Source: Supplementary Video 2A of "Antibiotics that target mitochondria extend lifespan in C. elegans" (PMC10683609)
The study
The authors keep age-synchronised wild-type (N2 Bristol) adult worms at 20°C on agar plates with heat-killed E. coli OP50 and FUdR, which stops laid eggs from hatching. They add compounds that affect mitochondria or metabolism and assess survival, lipofuscin autofluorescence, ATP content, body movement and pumping of the pharynx.

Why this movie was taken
It is one of four recordings (2A to 2D) of worms after about 14 days of treatment (the methods say day 13 from young adult). The four groups are vehicle control, doxycycline plus azithromycin (1 µM each), vitamin C alone (250 µM), and all three together. The caption does not say which group 2A shows; from the order it is probably the untreated control, but this is unsure. Single panel, transmitted light on an EVOS imaging system, no fluorescent marker. Scale bar 200 µm. No clock is printed and the frame interval is not given.

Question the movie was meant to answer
How does an adult worm of this age and group move its body, and does its pharynx pump?

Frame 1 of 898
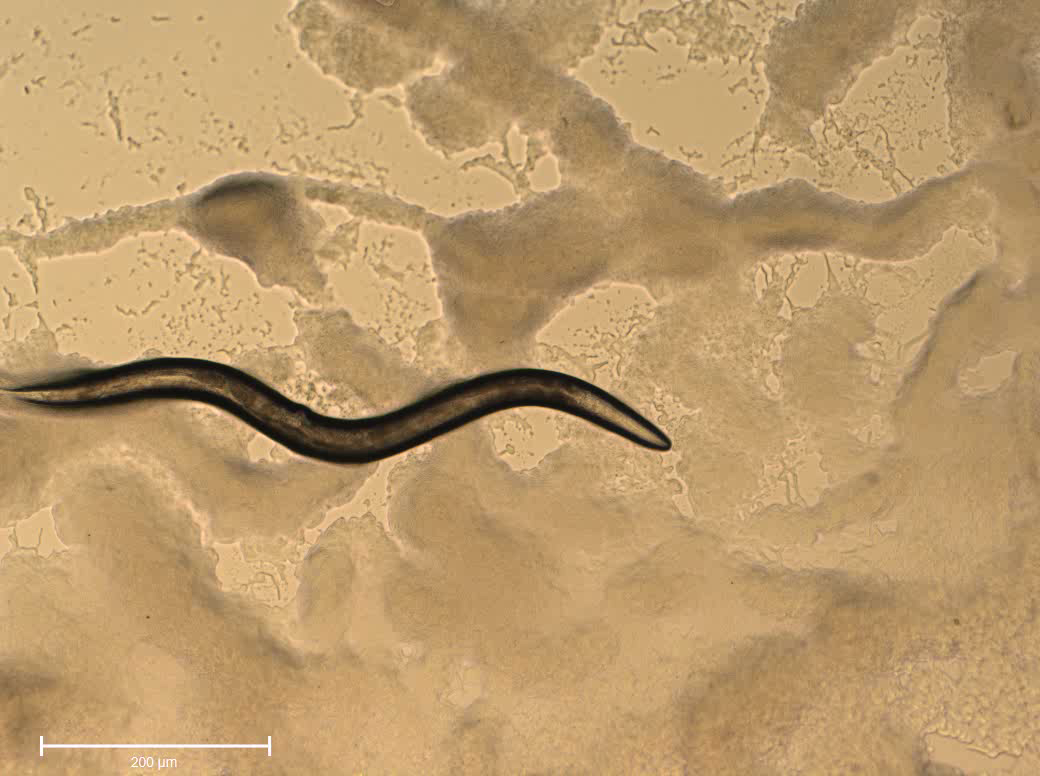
The system is an old adult hermaphrodite lying on a patchy lawn of heat-killed OP50, and the film asks how well two muscle systems still work. Body-wall muscles run in four longitudinal strips beneath the cuticle. Cholinergic motor neurons excite one side while GABAergic neurons relax the other, and the alternation, passed along the body, drives crawling as dorsoventral waves. The pharynx is a separate muscular pump with its own small nervous system; its contractions draw in bacteria, and the grinder crushes them before they enter the intestine. Both depend on mitochondrial ATP, and both are known to slow with age as muscle and neuromuscular signalling decline.

Here the worm holds a smooth, shallow wave of alternating bends, so its body is neither limp nor kinked. The blunt, paler end is probably the head, with the pharynx inside and the denser intestine behind it; the opposite end tapers like a tail. A small midbody bump is probably the vulva, which would mean the worm lies on its side, the usual crawling posture. The head rests in food, but a still frame cannot distinguish active crawling from a held posture, nor show pumping. The treatment group is also uncertain, though probably untreated.

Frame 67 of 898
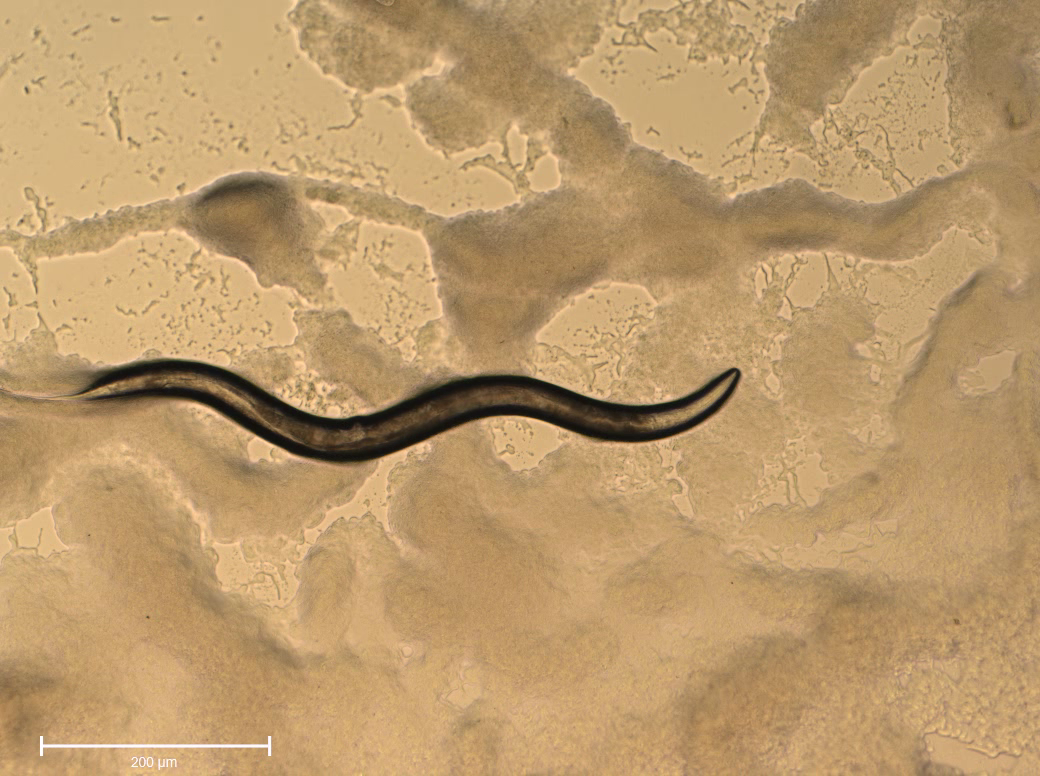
The worm is crawling forward slowly, with the blunt end leading, which supports calling it the head. The presumed vulva has advanced by a little more than one body width and the tail has been drawn along, while the bends stay nearly fixed relative to the food. The body therefore slides through its own curves. Each segment takes up the bend of the one ahead, so the contraction wave runs from head to tail relative to the animal with little slippage.

The head leads by making a new bend. It swings early and quickly from one side to the other, then extends more slowly, briefly straightening before curling again. If the bump is the vulva, this swing is from dorsal to ventral, so ventral head muscles are probably shortening as dorsal ones relax. The brief straightening may be a foraging movement layered on the crawl.

Neuromuscular coordination is thus preserved along the body at this age. Pumping cannot be judged: no grinder cycle is resolved.

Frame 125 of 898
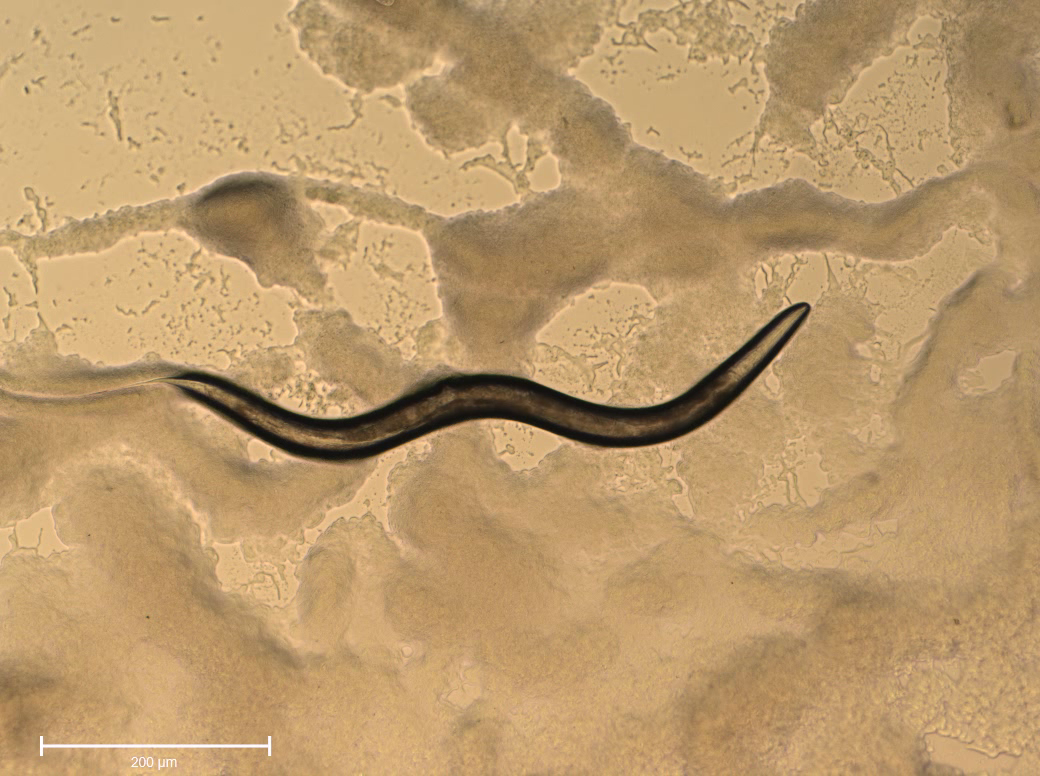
The worm keeps crawling forward and goes faster, its contraction wave still passing tailward along the body. Head, presumed vulva and tail all advance by about 85 µm, roughly two body widths, at a fairly even 1.5 µm per frame against about 0.85 before, while the bends drift back only slightly against the food. Most of the muscle work therefore becomes propulsion, and the tail follows the path already taken.

The presumed vulva has left the inside of one bend and is entering the outside of the next. Muscles on that ventral side were probably shortened and are now relaxing as their dorsal partners take over, probably with GABAergic inhibition helping.

The head has uncurled. Its tip briefly flexes the opposite way, probably a small foraging movement, and then the head extends nearly straight while the ventral bend settles into the neck behind it. A full opposite bend has not yet begun.

The pharyngeal bulbs and grinder remain unresolved, so this crawling says nothing about pumping.

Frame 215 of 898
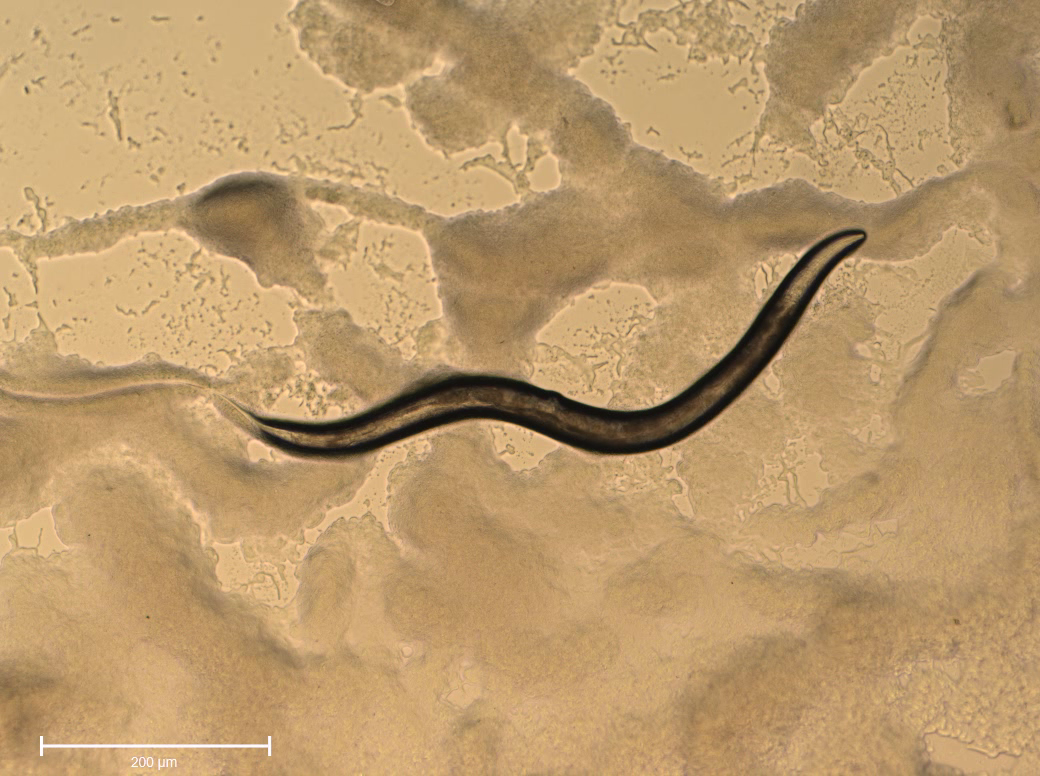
The worm is still crawling forward, but its head circuit is now testing directions rather than simply starting the next wave. The head bends dorsally, judging from the vulva side, then straightens and swings ventrally before turning dorsally again. The first dorsal bend is abandoned instead of passing into the neck. The ventral bend behind it therefore lengthens and deepens, steering the animal ventrally until its nose reaches a thick ridge of food. In other worms, head motor neurons such as RMD and SMD drive this kind of casting. Food chemistry or touch may bias it here, but chance head swings would look similar.

Forward progress falls to about a third of its recent pace as the dorsal bend is given up, before the nose reaches the ridge, then climbs back to about 1 µm per frame. The slowdown is therefore tied more closely to the head's change of direction than to contact with thick food. The trunk meanwhile keeps sliding along its established curves. The presumed vulva leaves the outside of one bend and approaches the inside of the next, so local ventral muscles are probably starting to shorten again.

The nose reaching food does not establish feeding: grinder motion remains unresolved.

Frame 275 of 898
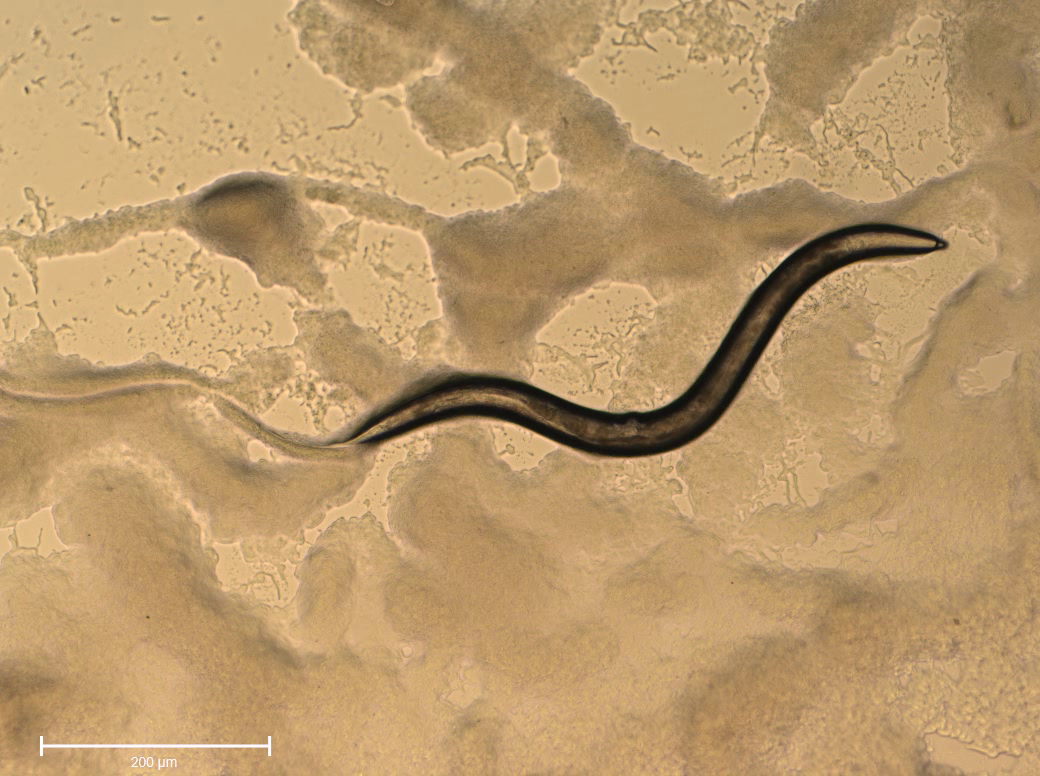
The worm has committed to the dorsal turn and is crawling steadily again. Unlike the abandoned attempt, this head bend is held and passed back into the neck, where it deepens as the head extends nearly straight beyond it. Dorsal neck muscles are therefore probably staying shortened while their ventral partners relax, turning a head swing into a full body wave.

Nose and presumed vulva each advance about 75 µm at an even pace of 1.3 µm per frame, close to the worm's speed before it began testing directions. The vulva now sits on the inside of the ventral bend, supporting the earlier inference that local ventral muscles would shorten. The tail leaves a single curved groove in the food that matches the bends it has just vacated, direct evidence of little sideways slip.

The nose skirts the food ridge and moves past it without pausing, so contact did not halt the worm. The grinder remains unresolved, and whether it pumped in passing is unknown.

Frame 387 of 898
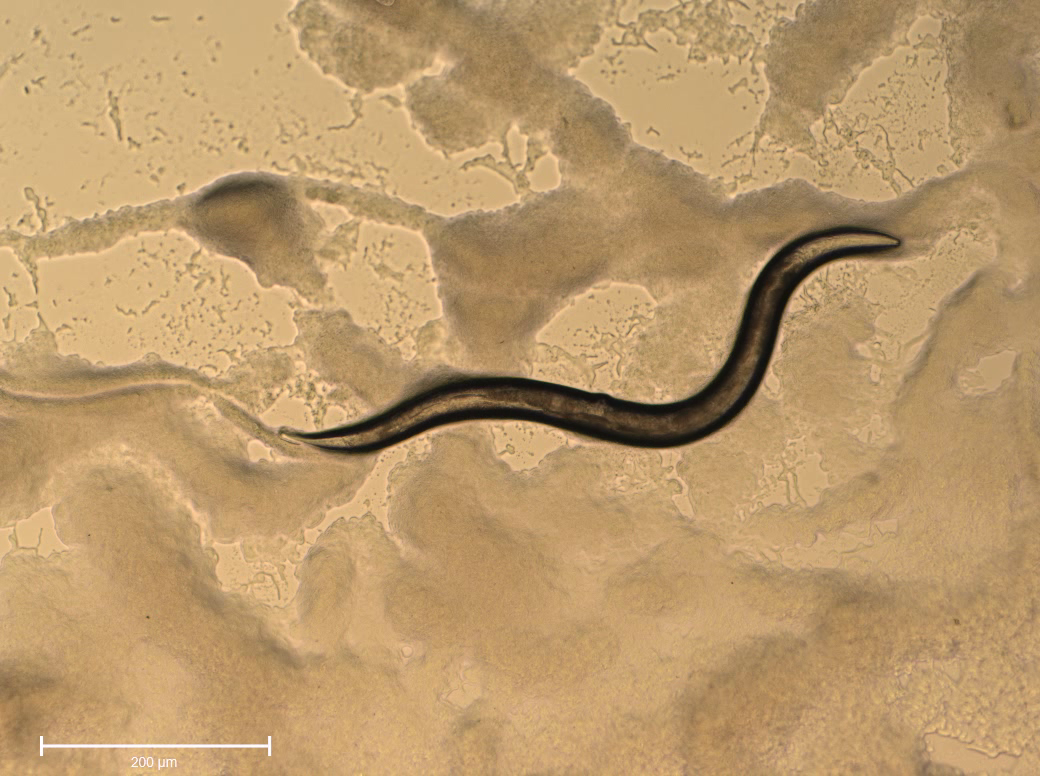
The worm switches from forward to backward crawling. At first it gains roughly another 40 µm at the presumed vulva while its nose swings ventrally toward the food edge. About a third of the way through the interval it stops and, within a few tens of frames, backs up at a steady 1.1 µm per frame, a little slower than its forward crawl. It retreats about 75 µm, and its tail re-enters the groove it had left. The bends shift little against the food while the body slides back through them, so the contraction wave now runs from tail to head relative to the animal.

In other worms, this switch hands control from AVB interneurons and B-type motor neurons to AVA and A-type motor neurons. Nose touch or food chemistry could have triggered it, but spontaneous reversals look the same. The head stops casting as the worm backs up, consistent with known tyramine-mediated suppression during touch-evoked reversals (PMC3614513), though one episode cannot show that mechanism.

This aged worm therefore retains both locomotor programmes. Pharyngeal pumping remains unresolved.

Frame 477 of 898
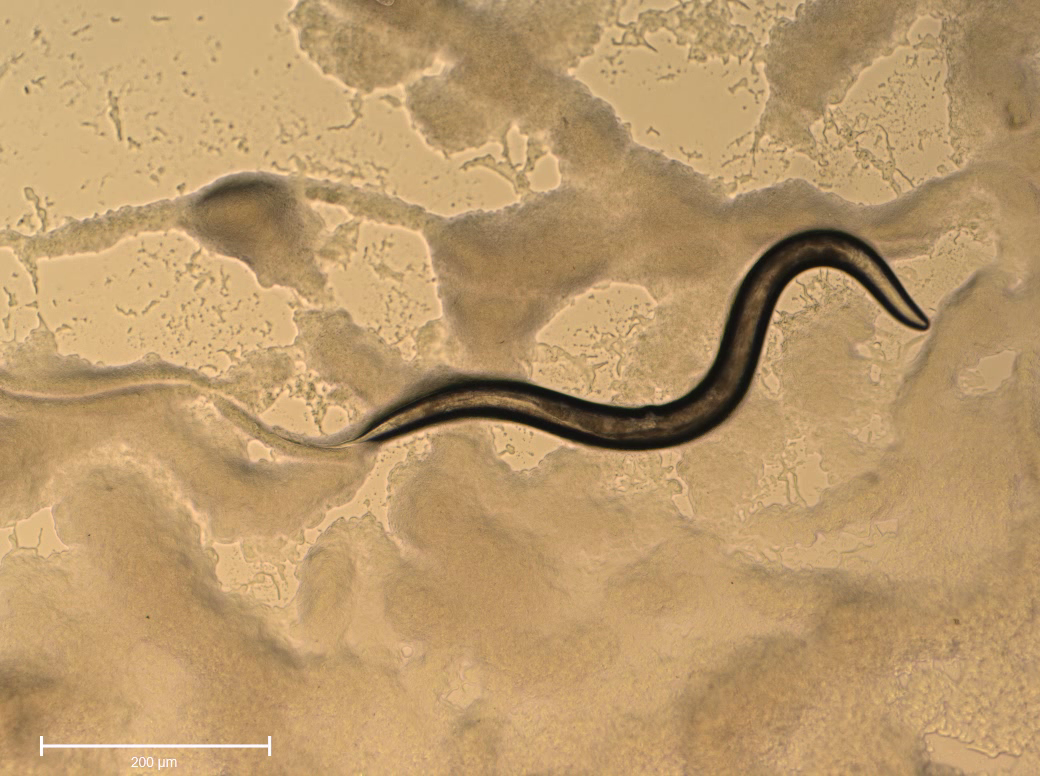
The worm ends its reversal and crawls forward again on a new heading. Backing fades over roughly another 20 µm at the presumed vulva, and the body nearly stalls. The head curls dorsally around this stall. Forward crawling then starts and carries the vulva about 70 µm, quickest soon after the stall and settling to about 1 µm per frame, while the tail is drawn back along its groove.

Control has probably returned from AVA and A-type motor neurons to AVB and B-type neurons, restoring a head-to-tail wave. The new dorsal bend is kept: dorsal muscles probably stay shortened as it passes into the neck, and the head straightens beyond it. The nose therefore leaves its earlier track and reaches a different food edge. In other worms, pairing reversal with a turn is a common search strategy, often through a deep ventral omega turn; this turn is shallower and dorsal.

The aged worm thus switches direction both ways and steers without losing coordination. Pumping remains unresolved.

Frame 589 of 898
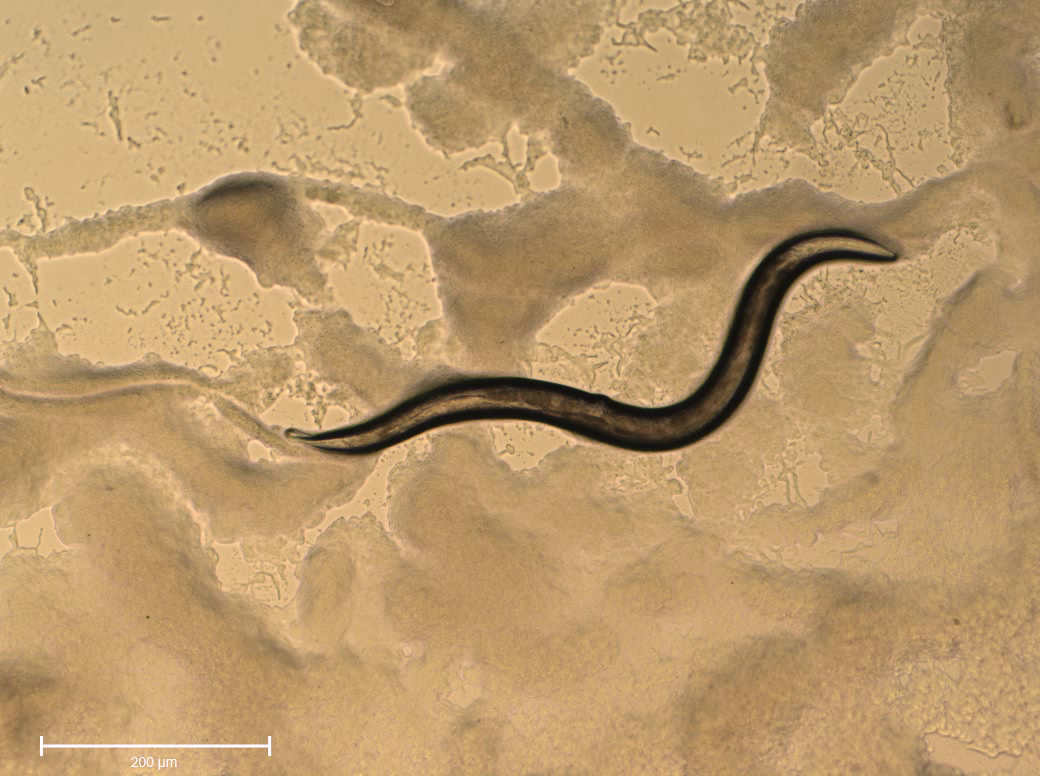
The worm reverses a second time, again with its nose at a food edge. Forward crawling first fades: the presumed vulva gains only about 40 µm, in shrinking steps, while the nose crosses into thicker food with a slight ventral flick of its tip. The body then slides backward by roughly 90 µm at the vulva, speeding up from about 1.5 to 2 µm per frame, nearly twice the first reversal, and the tail re-enters its groove.

The gradual stall looks less like an abrupt touch-evoked recoil than a slow handover from the forward to the backward circuit, but the backward drive that follows is strong. Food texture might contribute, as dopaminergic neurons slow other worms on bacteria, but two episodes near food cannot exclude spontaneous reversals or mechanical resistance.

While backing, the neck retraces nearly the path it had just made, without obvious casting, as in the first reversal. The vulva is leaving the inside of the ventral bend, so local ventral muscles are probably relaxing.

The aged neuromuscular system can therefore repeat reversals with little slippage. Pumping remains unresolved in the paler pharyngeal region.

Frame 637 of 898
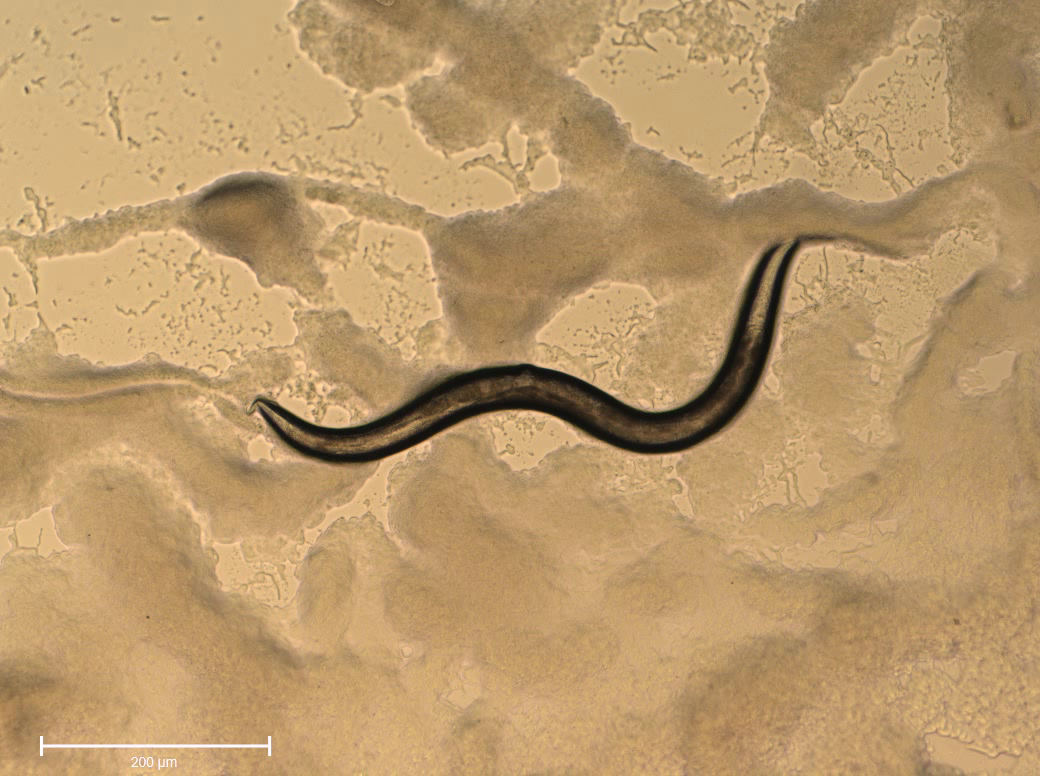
The worm continues its second reversal, but backward drive is weakening. The presumed vulva retreats about 43 µm in the first half of the interval and only about 19 µm in the second. The tail also slides back along its groove, then slows more than the midbody and nose do, so the posterior bends deepen. Propulsion therefore no longer turns fully into backward travel. The backward circuit may be losing drive before another switch, but resistance from the food around the tail could do the same.

The tail-to-head wave is still visible: the dorsal head bend passes out at the nose, leaving the head nearly straight and its own groove empty ahead. The vulva now sits on the outside of a dorsal bend, supporting the inferred relaxation of ventral muscles there, probably with dorsal partners shortened.

Fine transverse marks where the pale anterior meets the denser intestine move with the body, but show no clear pumping cycle.

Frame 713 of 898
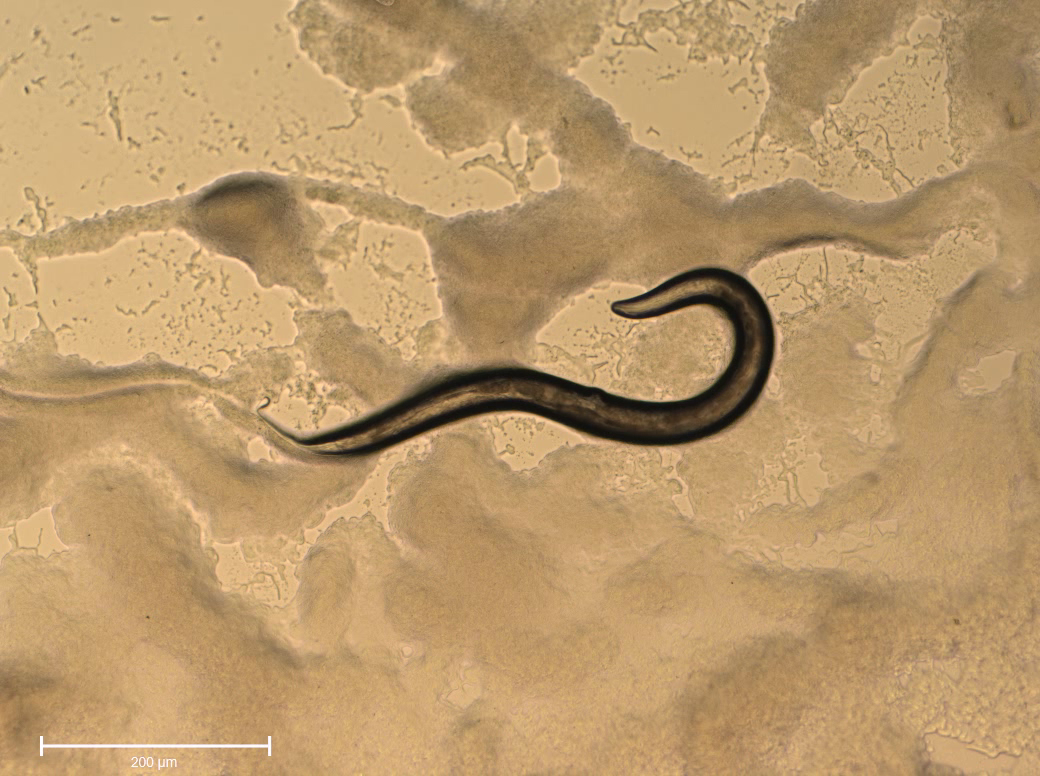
The worm ends its second reversal with a deep ventral turn, then crawls forward into it. The presumed vulva slips back only about 5 µm more and stalls. During this stall the head curls toward the vulva side, so ventral head and neck muscles are probably shortening strongly while dorsal ones relax. Forward drive then builds: the vulva gains about 65 µm, mostly in the second half, and the tail follows, leaving its hooked groove empty.

The curl is kept and deepens behind the head, which straightens beyond it until the nose points back almost opposite to the midbody's heading. This resembles the classic omega turn more than the earlier dorsal one did, though the nose never meets the body. In other worms, RIV and SMDV motor neurons bias post-reversal turns ventrally; the same circuit is probable here.

Aged ventral muscle can thus still bend the neck sharply. Pumping remains unresolved.

